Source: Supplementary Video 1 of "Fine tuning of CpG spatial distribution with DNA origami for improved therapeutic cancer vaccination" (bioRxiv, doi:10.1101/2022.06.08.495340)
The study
The authors build a block-shaped DNA origami nanoparticle (SQB, about 35 × 22.5 × 27 nm) carrying CpG oligonucleotides as adjuvant and ovalbumin (OVA) as model antigen, vary the CpG spacing, and test how immune cells and tumour-bearing mice respond.

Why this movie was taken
It belongs to the basic tests of how the particles interact with cells. It is cited with the confocal imaging of mouse bone marrow-derived dendritic cells (BMDCs) given the vaccine. In that imaging OVA carries Alexa Fluor 488, the origami carries Cy5, and late endosomes are labelled with an RFP reporter (CellLight) added one day before. Which display colour (blue, cyan, magenta, green; white where they overlap) stands for which label is not stated, nor is whether any blue is a separate stain. Single panel, live-cell confocal, 7 frames; the frame interval, start time after vaccine addition and CpG version are not given. Scale bar 20 µm.

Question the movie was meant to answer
How do the labelled vaccine signals relate to the dendritic cells and their late endosomes, and does this change over time?

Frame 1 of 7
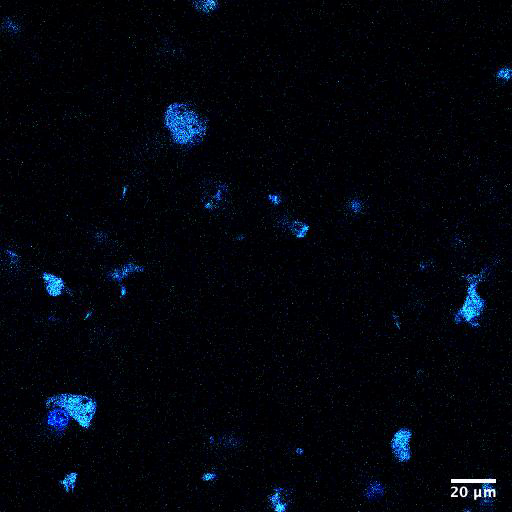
Dendritic cells grown from mouse bone marrow are professional samplers: they engulf particles, pass them through early to late endosomes, and there combine two jobs. In other work, mouse TLR9 senses DNA in endolysosomes, where cleavage lets it dimerise (PMC6030252), so CpG spacing on the origami could tune how receptors pair or cluster; OVA is cut into peptides for MHC II or, by cross-presentation, MHC I. A later origami vaccine activated dendritic cells better with antigen attached to the particle than with antigen merely given alongside it (PMC10802255), so the experiment asks whether OVA, origami and the late-endosome reporter meet in the same compartments over time.

At this first time point the cells are sparse and varied: some rounded, some drawn out with irregular extensions, as expected of dendritic cells, the larger ones about 20 µm across. Their signal mostly fills the cell body diffusely, broken in the large lower cell by small dark voids, probably vacuoles or endosomes that exclude it. That cell reaches an arm over a rounder neighbour of about 10 µm, which largely lacks the second, brighter component, so the two differ in labelling or state. The exception to diffuse filling is a faint round cell near the centre, where signal sits in a few patches that could be loaded endosomes or other organelles. Because label identities are not given, neither the patches nor the diffuse signal can itself count as uptake; reporter, stain, autofluorescence and cargo all remain possible.

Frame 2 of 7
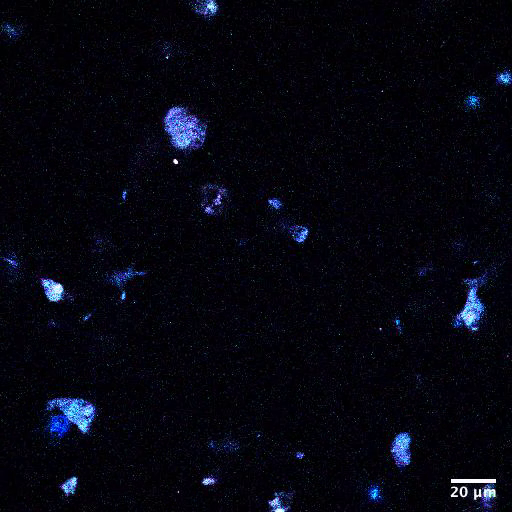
A label that was barely detectable in the dendritic cells at the first time point is now two to three times brighter, probably because at least one vaccine component is binding to them or being taken in. The gain is selective: most cells show it, strongest in one side of the small tapered cell and in the base of the elongated cell, while the rounder neighbour of the large lower cell does not gain and the medium stays dark. That selectivity argues against a simple detector or display change, although the field also shifted by about 2 µm, so a change of focus could contribute.

Label is already gathering in parts of cells. The large upper cell has gained a brighter patch at its lower edge in more than one component, and the patches in the faint round cell near the centre have become discrete clumps inside a dim outline. Both could be compartments filling with cargo. Elsewhere the signal is diffuse, which fits poorly with cargo confined to endosomes.

A compact spot 2–3 µm across, bright in several labels, has appeared outside the large upper cell. It may be aggregated vaccine or debris, and warns that overlap alone does not prove late-endosomal delivery. Round bodies about 8 µm wide also come and go between the cells, probably unattached cells drifting through, while the resident cells barely change shape.

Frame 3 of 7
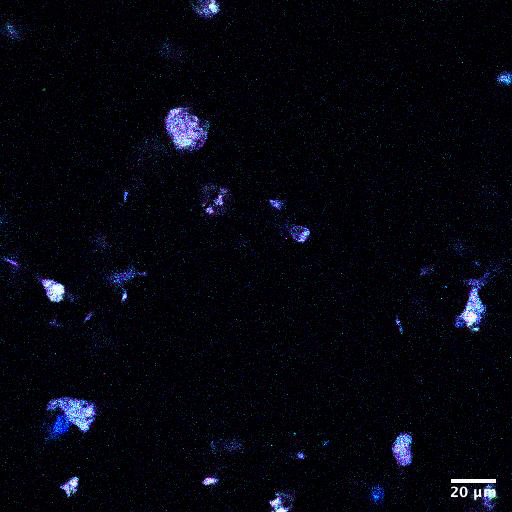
The dendritic cells keep gaining the label that rose in frame 2, though by less than before, consistent with continued binding or uptake of a vaccine component whose identity is unknown. The uneven pattern set in frame 2 is strengthening rather than spreading out. The elongated cell's broad base, where several labels overlap, has brightened further, as have the lower patch of the large upper cell and the clumps in the faint round cell near the centre, whose surroundings stay dim. These would fit cargo gathering in endosomes, but the patches are several micrometres wide, so each could equally be a crowded or thicker perinuclear region. The small cell to the right of centre still carries signal around a darker interior, probably a nucleus or vacuole that excludes it.

The cell against the large lower one changes outline, becoming wedge-shaped with a diffuse extension on its far side, but still largely lacks this label, so the difference between cells persists. The compact spot outside the large upper cell has gone without visible entry, favouring a drifting aggregate or debris. The round body at the upper right, present only in frame 2, has also gone, so it was probably a loose cell passing through.

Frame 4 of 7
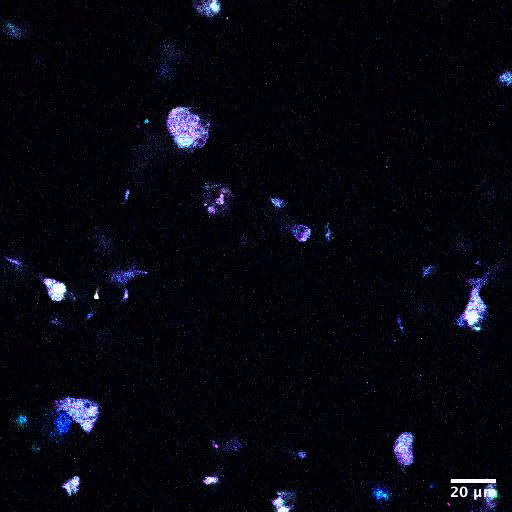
The large lower dendritic cell is starting to pull back the arm that it held over its neighbour: the arm's tip is now ragged and much fainter, while the rest of the cell stays in place. Its body stays pressed against the neighbour, which still largely lacks the other labels.

Loading continues more slowly, and differently from cell to cell. In the large lower cell one component rises by about a quarter while the others hardly change; in the large upper cell two components rise nearly together. That difference fits unequal accumulation of vaccine components better than bleaching, since the other components in these cells do not fall, or a detector drift, which should affect all cells alike. The large upper cell keeps its lower patch, with a different mix from the rest of its body, so its signals do not simply report cell thickness. The clumps in the faint round cell have persisted since frame 1, which favours stable compartments over passing particles. In the large lower cell, small round voids remain dark in every label; if they are vacuoles or endosomes, they hold no detectable cargo.

A small faint body near the lower edge has gained a compact bright spot dominated by the rising component, perhaps a captured vaccine particle or a newly filled compartment. Other bodies, including a compact multi-label spot between cells, have appeared already bright and are probably drifting through, so they are not evidence of delivery.

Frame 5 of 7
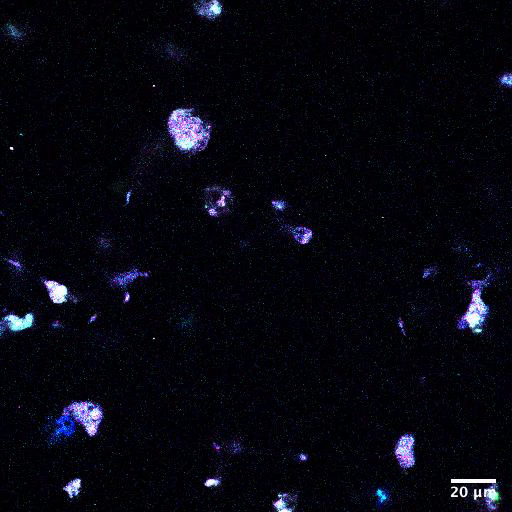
The large lower dendritic cell has now withdrawn the arm that covered its neighbour, its margin drawing back by about 5 µm since frame 3 while the cells around it only drift together. Retracting a protrusion is ordinary behaviour for a live dendritic cell, though an arm lifting out of the optical section would look similar. The neighbour, still touching the shortened cell, has become irregular with a dark interior, and its diffuse far-side extension is longer, so the pair may be rearranging together. It still lacks most of the other labels despite the contact, so there is no sign of transfer between the two.

Loading goes on but is slowing: the rising component gains only about 5–10% in most cells this time. Inside the large lower cell, the rounded region a few micrometres wide beside a dark void, brightening since frame 3, is now strong in several labels. It could be a cargo-filled compartment, but one optical section cannot show that. The clumps in the faint round cell persist, as does the new spot near the lower edge.

An irregular body about 15 µm long has appeared near the tapered cell, already bright and with a different label mix. It probably drifted or crawled in, so its brightness does not record uptake here. Frame 4's compact spot has gone, again favouring a drifting particle.

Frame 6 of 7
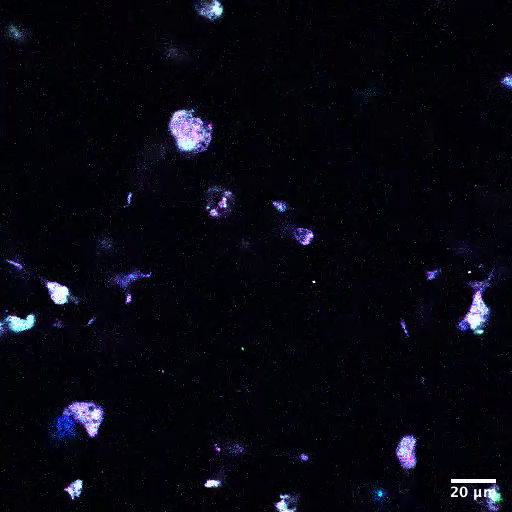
The dendritic cells have largely reached a steady pattern over this interval: their label mix and shapes change little, and nearly all shift slightly together, so this is field drift, not migration. The large lower cell does not re-extend the arm it withdrew by frame 5. The large upper cell keeps its distinct patch at the lower edge, with about the same contrast against the rest of the cell. That persistence since frame 2 favours a lasting internal region, perhaps a cluster of cargo-bearing compartments near the nucleus, though no label can be assigned to endosomes. The clumps in the faint round cell also hold their places, as retained cargo would.

The neighbour of the large lower cell has changed again: its dark interior has filled, and its narrow extension has been replaced by a broad diffuse skirt on the same side. Such quick changes could be membrane ruffling or a shift in focal plane, which one optical section cannot separate. It still lacks most other labels.

The irregular body near the tapered cell has stayed put with much the same shape, so it has probably settled or attached.

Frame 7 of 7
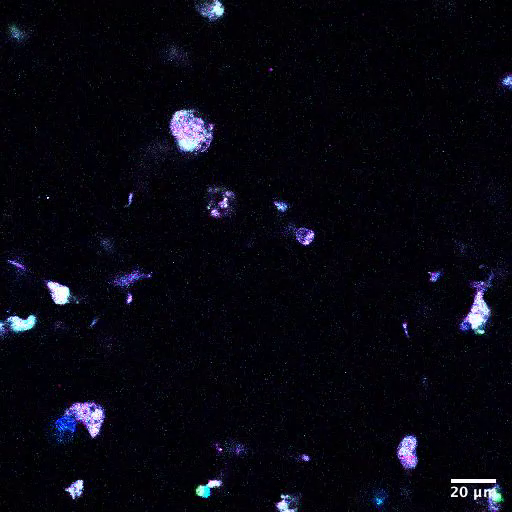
The dendritic cells end the movie in much the same state as in frame 6, holding their labels with little new redistribution. The large upper cell keeps its distinct lower patch, the large lower cell keeps its bright region beside a dark void, and the clumps in the faint round cell remain. This stability fits cargo retained in lasting compartments, with any rapid loading over before this interval, though nothing identifies those compartments as late endosomes. The large lower cell's neighbour is still pressed against it and still lacks most other labels, so prolonged contact has produced no visible transfer.

The one clear arrival is a rounded body about 6 µm wide, touching a small bright cell near the lower edge, with a label mix unlike that cell's. It was already bright when it appeared, so it probably drifted in as a small cell, cell fragment or aggregate; attachment is possible, but engulfment is not shown. Overall, the movie supports persistent, uneven cell-associated labelling more than proven endosomal co-delivery.

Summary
Dendritic cells engulf particles and carry them into late endosomes. In other work, TLR9 senses DNA in endolysosomes (PMC6030252) and antigen is processed for presentation, so adjuvant and antigen should act best in the same cell. No clock is given, so times are frame numbers. In frame 1 the cells carry a mostly diffuse signal, and the faint central cell already has patches. From frame 2 most cells gain a label that was barely detectable before, probably a vaccine component binding or entering. The rise is steepest between frames 1 and 2, slows through frame 5 and nearly levels off by frames 6–7, ending four- to sixfold higher in the main cells. It is uneven within cells from frame 2: the elongated cell's base, the large upper cell's lower patch and the faint cell's clumps brighten most. A small body near the lower edge gains a compact spot in frame 4 and keeps it. The large lower cell withdraws an arm from over its neighbour in frames 4–5, by about 5 µm; the neighbour stays in contact and poorly labelled. Most other resident cells keep their positions and shapes, and several bright bodies arrive already labelled from outside.

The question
The movie answers this partly. It shows that labels associate with cells rather than the medium, that cells differ in how much they carry, and that loading is early and slows. Because the gain differs between cells and is slight in the neighbour, a uniform detector or display change cannot explain it alone. Several labels overlap within the same cells, most clearly in the tapered and elongated cells. It does not show whether OVA and origami meet in late endosomes: no label can be assigned, most signal is diffuse, and overlap in one optical section cannot separate neighbouring compartments. The clumps in the faint round cell (frames 1–7) are the best candidates. Single channels, a known start time and unloaded control cells would be needed.

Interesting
First, the large upper cell gains a lower patch with a label mix unlike its remaining body (frames 2–7), and there two components rise together, whereas in the large lower cell mainly one rises. Antigen and origami may enter or separate differently, or the patch may be a perinuclear region or a second cell. The difference is clear, its cause uncertain; z-stacks with single channels and a membrane marker would test it.

Second, the faint round cell holds discrete clumps, whereas most cells look filled. Filled cells may have released cargo or free dye into the cytosol, or may be dying and leaky; a dye on a protein reports the dye, not intact protein (PMC5460861). Confidence is low; a viability dye, a galectin damage reporter and a dye-only control would help.

Third, the large lower cell's neighbour stays poorly labelled despite contact (frames 1–7), even while the larger cell retracts its arm, so loading may depend on cell type or maturity. The difference is robust within this one pair, but its cause is unknown. CD11c, MHC II and viability staining, with flow cytometry for uptake, would test this.

